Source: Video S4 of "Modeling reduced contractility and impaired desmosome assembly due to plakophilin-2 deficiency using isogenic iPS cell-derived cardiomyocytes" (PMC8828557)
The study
The authors made iPS cells from a patient with arrhythmogenic cardiomyopathy carrying a heterozygous frameshift in PKP2 (plakophilin-2, a desmosome protein). With CRISPR/Cas9 they derived lines sharing one genetic background: Hetero (mutation kept), HDR (both alleles wild type) and NHEJ (both alleles frameshifted). All were differentiated into cardiomyocyte monolayers.

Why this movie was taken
It follows the HDR (corrected) monolayer at the same fixed plate position on days 14, 18 and 28 of differentiation, without replating. Imaging is bright field on a cell motion imaging system, with no fluorescent marker, so grey levels are not a reporter. Serum medium was used from day 14; non-cardiomyocytes may also be present. One field is shown between black side bars. Frame interval, playback speed and scale are not stated for the movie.

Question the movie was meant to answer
How do the monolayer's appearance and its contractile motion compare between the filmed days?

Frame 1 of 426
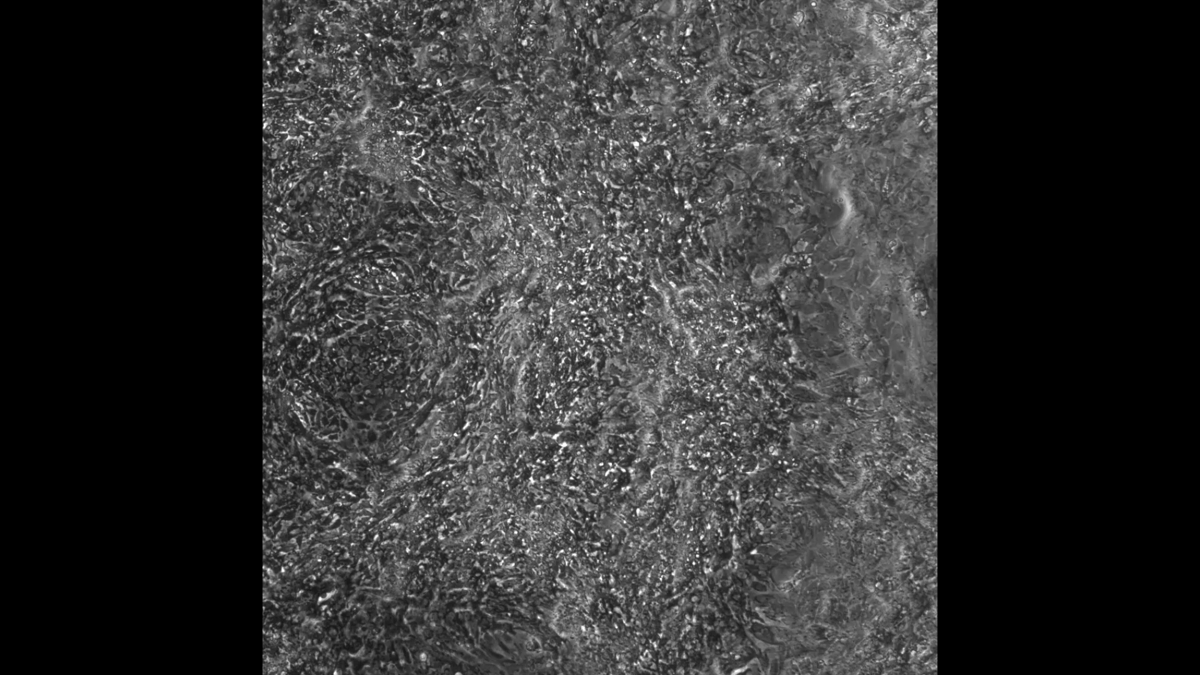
This is a sheet of human iPS-derived cardiomyocytes in which both PKP2 alleles are wild type after correction. In such sheets, action potentials spread through gap junctions, calcium enters and is released from internal stores, and sarcomeres shorten together. Each beat therefore pulls on every cell-cell contact. Desmosomes carry much of that load: plakophilin-2 helps tie desmosomal cadherins to desmoplakin, which anchors the desmin filaments. The movie tests whether a sheet with restored PKP2 stays intact and keeps contracting at one position over two weeks of its own pulling, without replating.

In this opening frame, presumably day 14, the sheet is confluent, with no open tear or bare gap that I can identify. Most of the field is densely packed, with small refractile cells and granules that suggest thick, possibly layered tissue. Elongated cells curve around a roughly circular patch on one flank, probably reflecting local alignment under shared tension. The opposite flank holds smoother, thinner tissue with broad, flat cell outlines; these may be non-cardiomyocytes or spread cardiomyocytes, which bright field cannot separate. Desmosomes and sarcomeres are not resolved, and one still frame cannot show whether the sheet is beating, so contraction has to be judged from the displacement that follows.

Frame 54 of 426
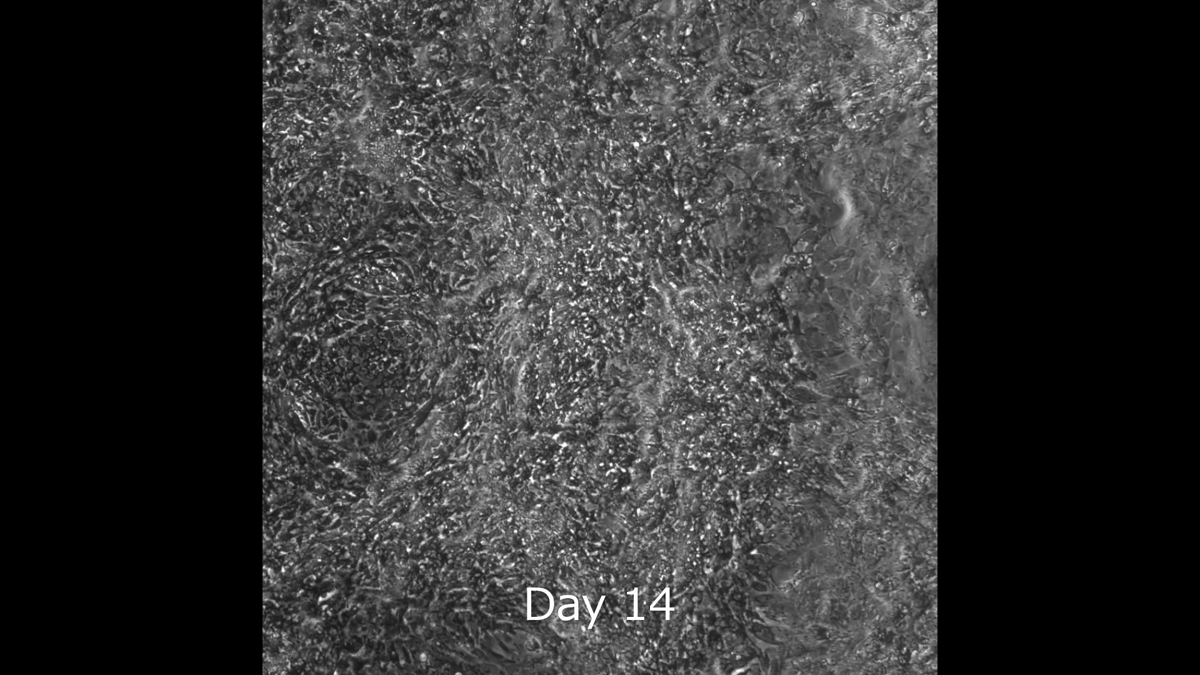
The corrected sheet beats regularly on day 14; the caption now confirms the day. A contraction already under way at the opening relaxes, then two more follow, starting near frames 17 and 40, one beat about every 23 frames. The dense centre moves most, by about 0.4% of the field width, while the circular patch moves roughly fifteen times less. Vibration or a focus shift should move both, so this is tissue motion.

In each beat the centre is first drawn toward one end of the sheet, then swings back past its resting place before settling. Regions farther along the sheet start some 2 to 4 frames later, so shortening probably passes along the tissue, each part being pulled by its neighbour and then pulling back. In other iPS-derived sheets, too, some regions appear to be passively stretched (PMC7511828), so the largest displacement need not mark the strongest cells. Between beats the sheet lies almost still for about 6 frames, and cells return to their places with no tear. That fits junctions and matrix adhesions carrying the load elastically, without isolating PKP2's share.

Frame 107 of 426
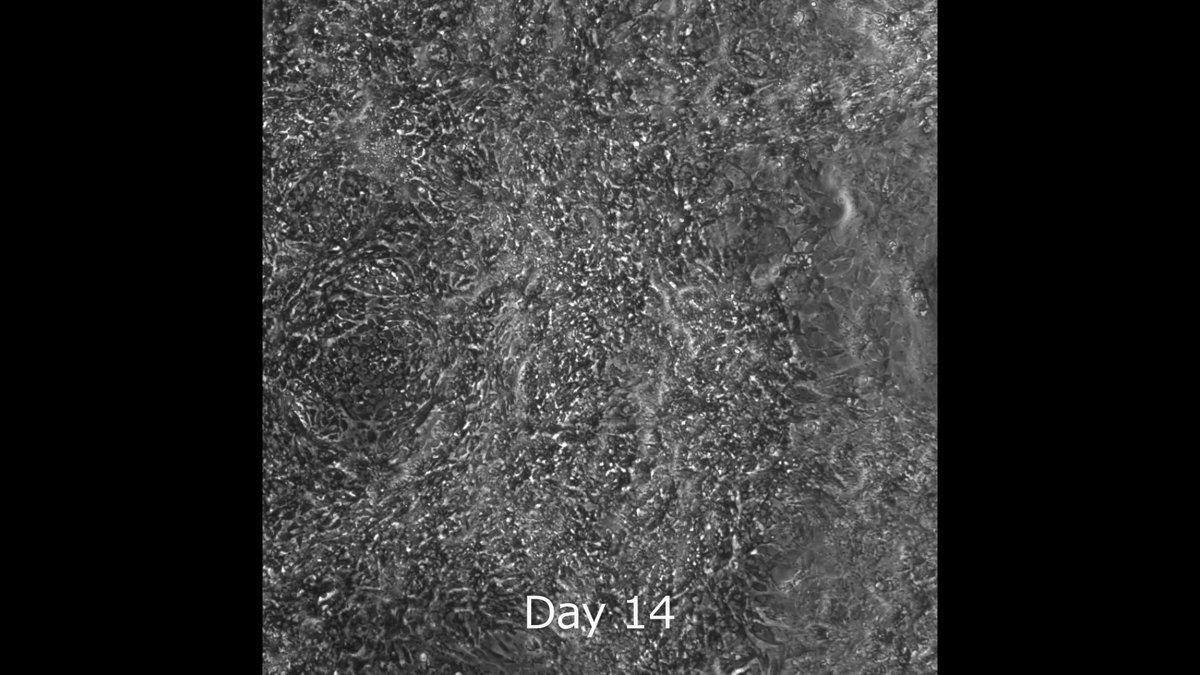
The corrected day 14 sheet keeps a steady pacemaker rhythm: two full beats pass here, starting near frames 62 and 85, with the same interval and amplitude as before, and the tissue is at rest at the end of the interval. Such regularity fits spontaneous pacemaker activity conducted through a coupled sheet, although the electrical signal itself is not recorded.

Each beat repeats the same path, with the centre pulled one way and then rebounding past rest, and smaller, later movements toward the thin flank. The circular patch stays almost motionless, either because its cells contract little or because they are firmly anchored; bright field cannot say which. Resting positions at frames 13 and 105 agree closely, so repeated pulling leaves no measurable slip between neighbours and no gap opens. Cell-cell and matrix attachments therefore recoil elastically over these few beats, although so short a recording cannot test slow wear over days.

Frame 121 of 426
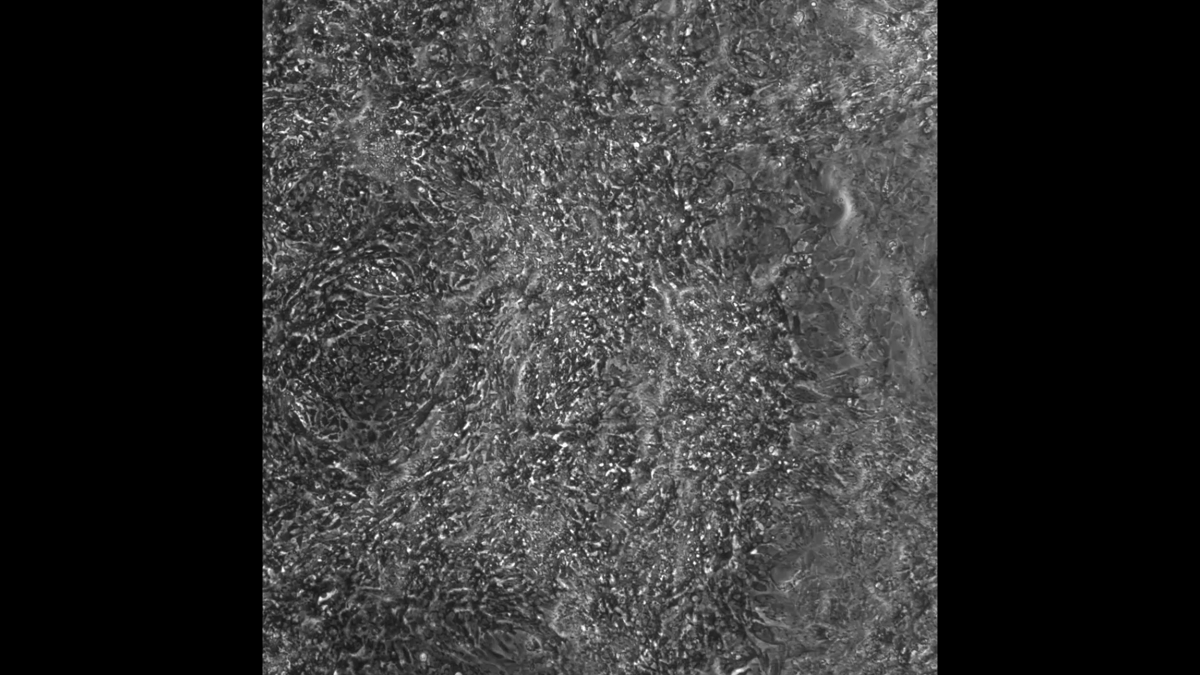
The corrected sheet starts another day 14 beat, and the recording stops before it has relaxed. From rest near frame 107 the dense centre is drawn toward the same end as before, reverses, and is still displaced in the last frame. The shape changes of refractile clusters are therefore the pull of contraction, on time for the 23-frame rhythm, rather than flicker.

The movement again begins in the centre and reaches the tissue nearer the thin flank a few frames later, while the circular patch hardly moves. The beat is thus coordinated but not simultaneous across the sheet. A delay of several frames in motion need not be electrical delay, because softer or stiffer neighbours also set when each region is dragged. No gap opens under this load. The holding contacts fit functional desmosomes, yet adherens junctions and matrix adhesion could also explain them.

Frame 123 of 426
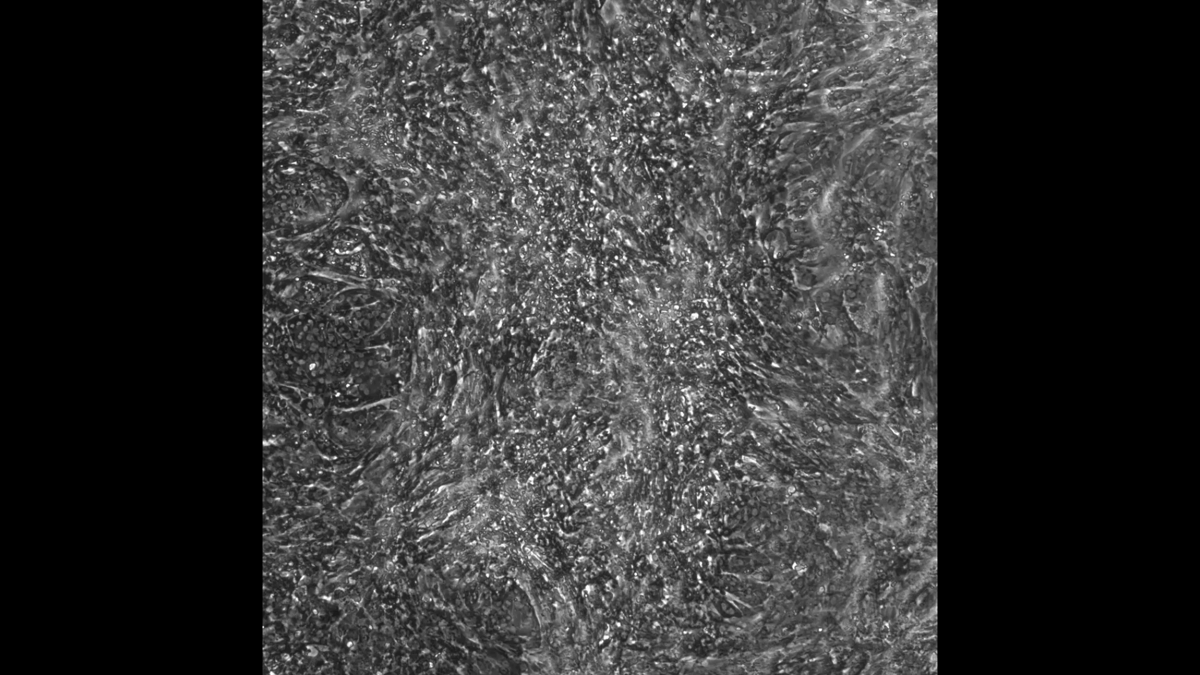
The recording has jumped to a later day, presumably day 18, so the differences reflect days of remodelling rather than a beat. The corrected sheet is still confluent, with no clear tear, but its cells have reorganised. The formerly smooth, thin flank is now more textured, with elongated cells running in curved bands, and streams of aligned cells border the granular centre. On the opposite flank, the area of the circular patch now holds many rounded outlines crossed by long, taut-looking strands, with another smooth-edged oval patch nearby.

Sustained contractile tension probably aligned the cells and their matrix along lines of pull, while intact contacts let the sheet rearrange without opening. Non-cardiomyocytes proliferating and spreading in serum could also fill the thin flank and form the strands; bright field cannot separate these. Individual cells cannot be traced across the gap, and two stills from different days say nothing about whether contraction has changed.

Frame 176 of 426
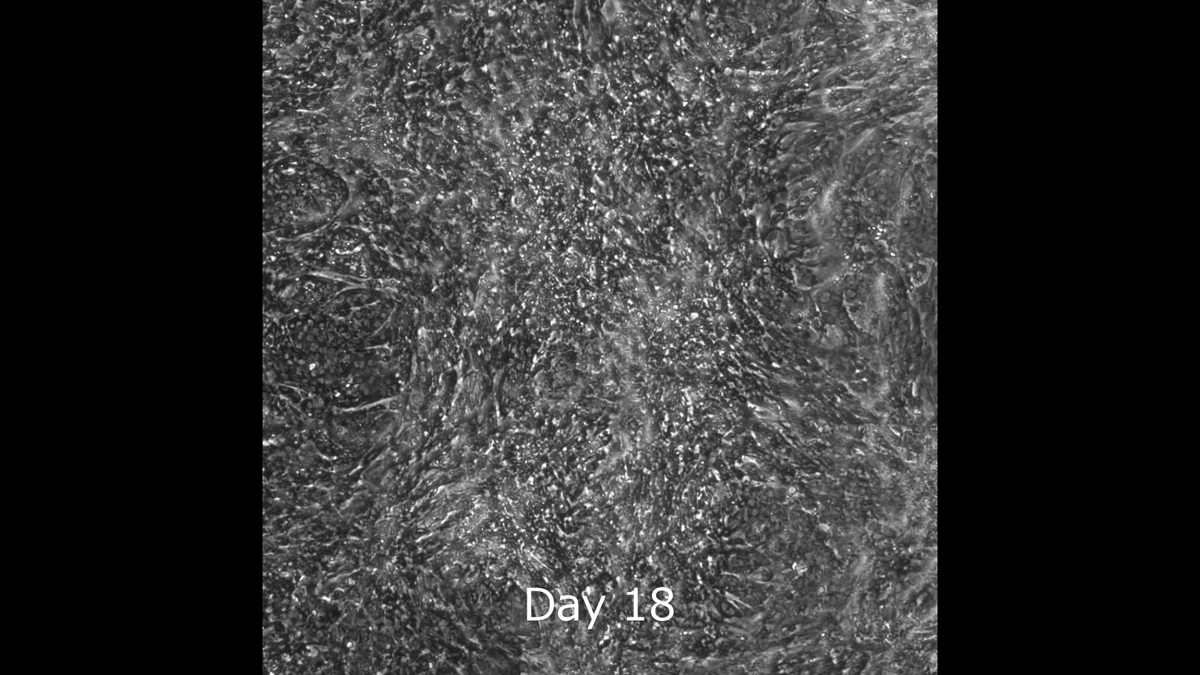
The corrected sheet is beating faster on day 18, as the caption now labels it. Three contractions peak near frames 131, 147 and 163, one about every 16 frames against 23 on day 14, and a fourth has begun by the end. If the clips play at the same rate, spontaneous beating is about 1.4 times faster, perhaps through stronger pacemaker currents, medium change or temperature; the movie cannot separate these.

The dense centre is again pulled quickly toward the same end as on day 14 and returns, and two other areas, a lobe beside the strand-bearing flank and a band running into the curved flank, move strongly too. The quiet pause between beats has almost gone: some part of the sheet is always moving, as expected when beats come sooner and regions are out of step. The rounded outlines and taut strands of the former circular-patch area barely move, so they are stiffly anchored or non-contractile. Neighbours stay together throughout, with no gap.

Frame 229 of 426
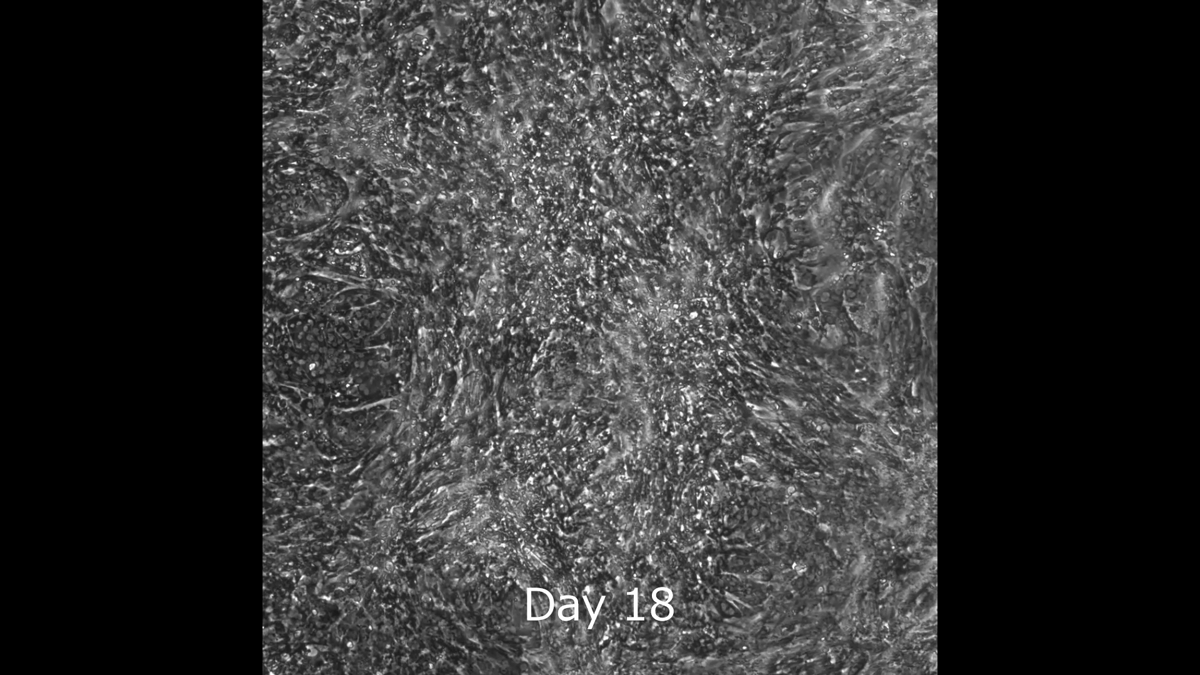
The corrected day 18 sheet contracts four times here, peaking near frames 179, 194, 210 and 226, with intervals that agree to within a frame and nearly equal amplitude. The rhythm is therefore steady, with no dropped or extra beat. The change in granules between the start and end of the interval is simply a different phase of the beat.

Movement is not confined to the dense centre. The lobe beside the strand-bearing flank and the band entering the curved flank share the rhythm, but they move in other directions and the band lags the centre by a few frames. Regions between them are briefly stretched while others draw together, so the sheet works as mechanically linked patches pulling on each other. The strand-bearing area stays almost still, which argues against focus or image noise as the source. Cells return after each pull and no gap opens. Cell contacts and matrix adhesions are holding under cyclic load, but this alone cannot be credited to restored PKP2.

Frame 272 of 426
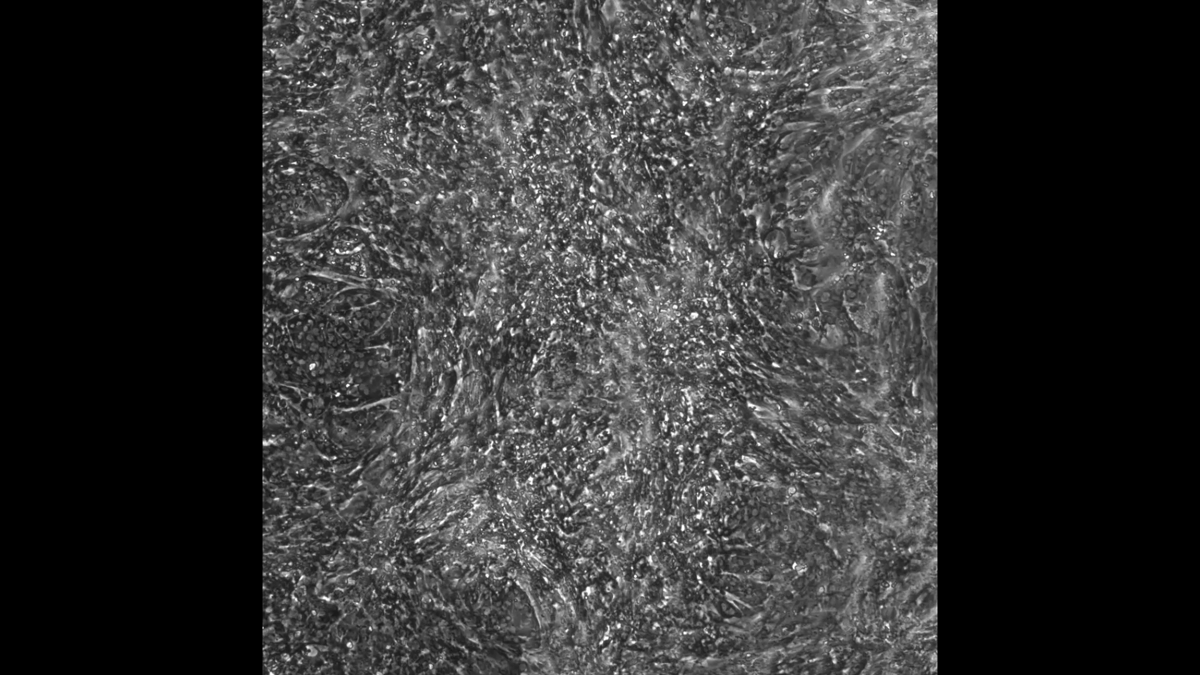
The corrected sheet keeps beating at the same pace to the end of the day 18 recording, with contractions peaking near frames 242 and 258 and another in progress when it stops. Over about nine beats the interval has stayed near 16 frames and the amplitude has not faded, so there is no sign of fatigue or irregular rhythm over this short stretch.

The final frame looks different in the dense centre because the tissue is caught mid-pull. Averaged over the whole field, cells travel about one sixth farther in each beat than on day 14 and reach a peak speed nearly 30% higher. This is larger motion, not proof of greater force: softer surroundings, more contractile cells or more even recruitment could all add displacement. The oval patch, the strands and the curved bands keep their neighbours from beat to beat, so the attachments withstand this faster cycling without visible tearing.

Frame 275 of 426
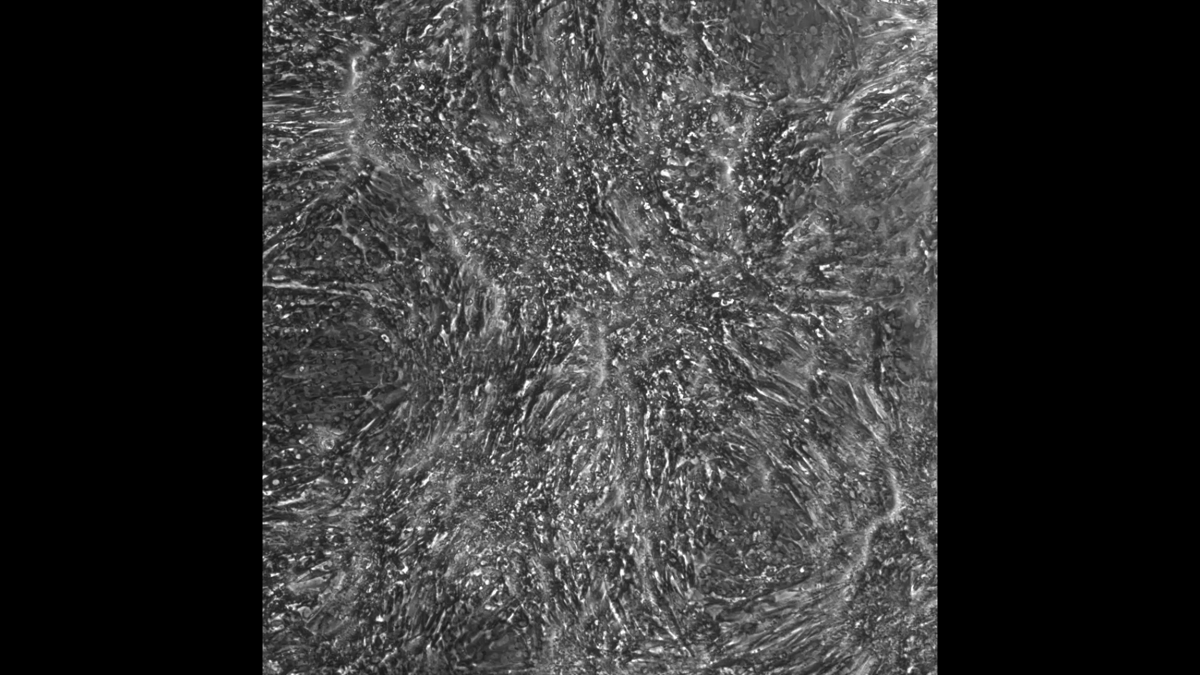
The recording has jumped again, presumably to day 28, so the differences reflect days of tissue remodelling, not a beat. The corrected sheet is still confluent, with no clear tear, but its cells are now more strongly aligned. Streams of elongated cells fan out from the granular centre, which is itself more streaked, and parallel strands run into a pale ridge on the flank that held the oval patch. A second, sinuous ridge has appeared on the opposite flank. An area of rounded outlines persists beside the strands, but the oval patch is no longer recognisable.

Repeated or sustained tension probably drew cells and matrix into these tracts, with the ridges forming where tissue thickened or buckled between differently oriented regions. Cardiomyocyte elongation, spreading non-cardiomyocytes and matrix deposition could all contribute. Staying continuous through this reorganisation fits load-bearing junctions, but does not isolate PKP2's role, and alignment alone does not show stronger contraction.

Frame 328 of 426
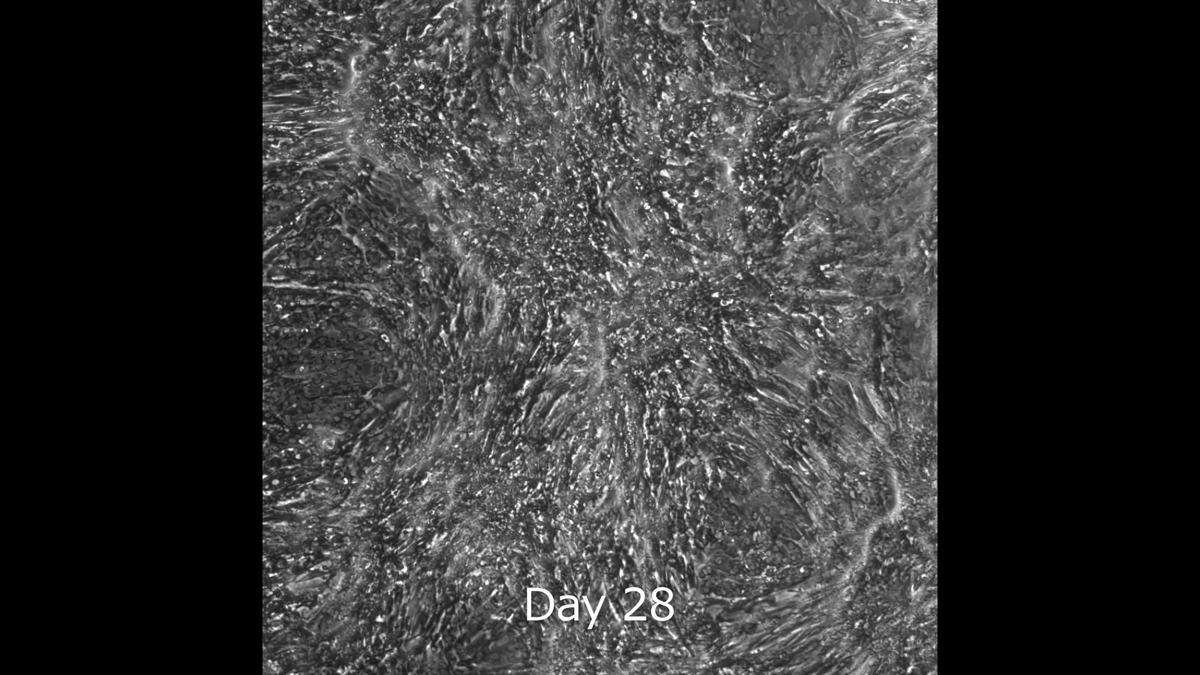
The corrected sheet is still beating on day 28, which the caption now confirms. Three contractions peak near frames 287, 302 and 318, one about every 15.5 frames, so the rhythm is close to that of day 18. Each has a fast stroke followed by a slower return.

The largest excursions in the dense centre are now about 0.2% of the field width, roughly half those of day 18, and motion is shared more evenly between the centre and the fanning tracts below it. The fast stroke draws the centre away from the end it was pulled toward on days 14 and 18, and toward the flank with the sinuous ridge, so the site that contracts first or the tissue that resists has probably shifted. The ridge on the strand-bearing side rides with the beating tissue and the sinuous ridge moves about half as much; both keep their shape, so they are stable structures, not a contraction caught in progress. Stiffer aligned matrix could shorten the excursion without weaker cells. No gap opens.

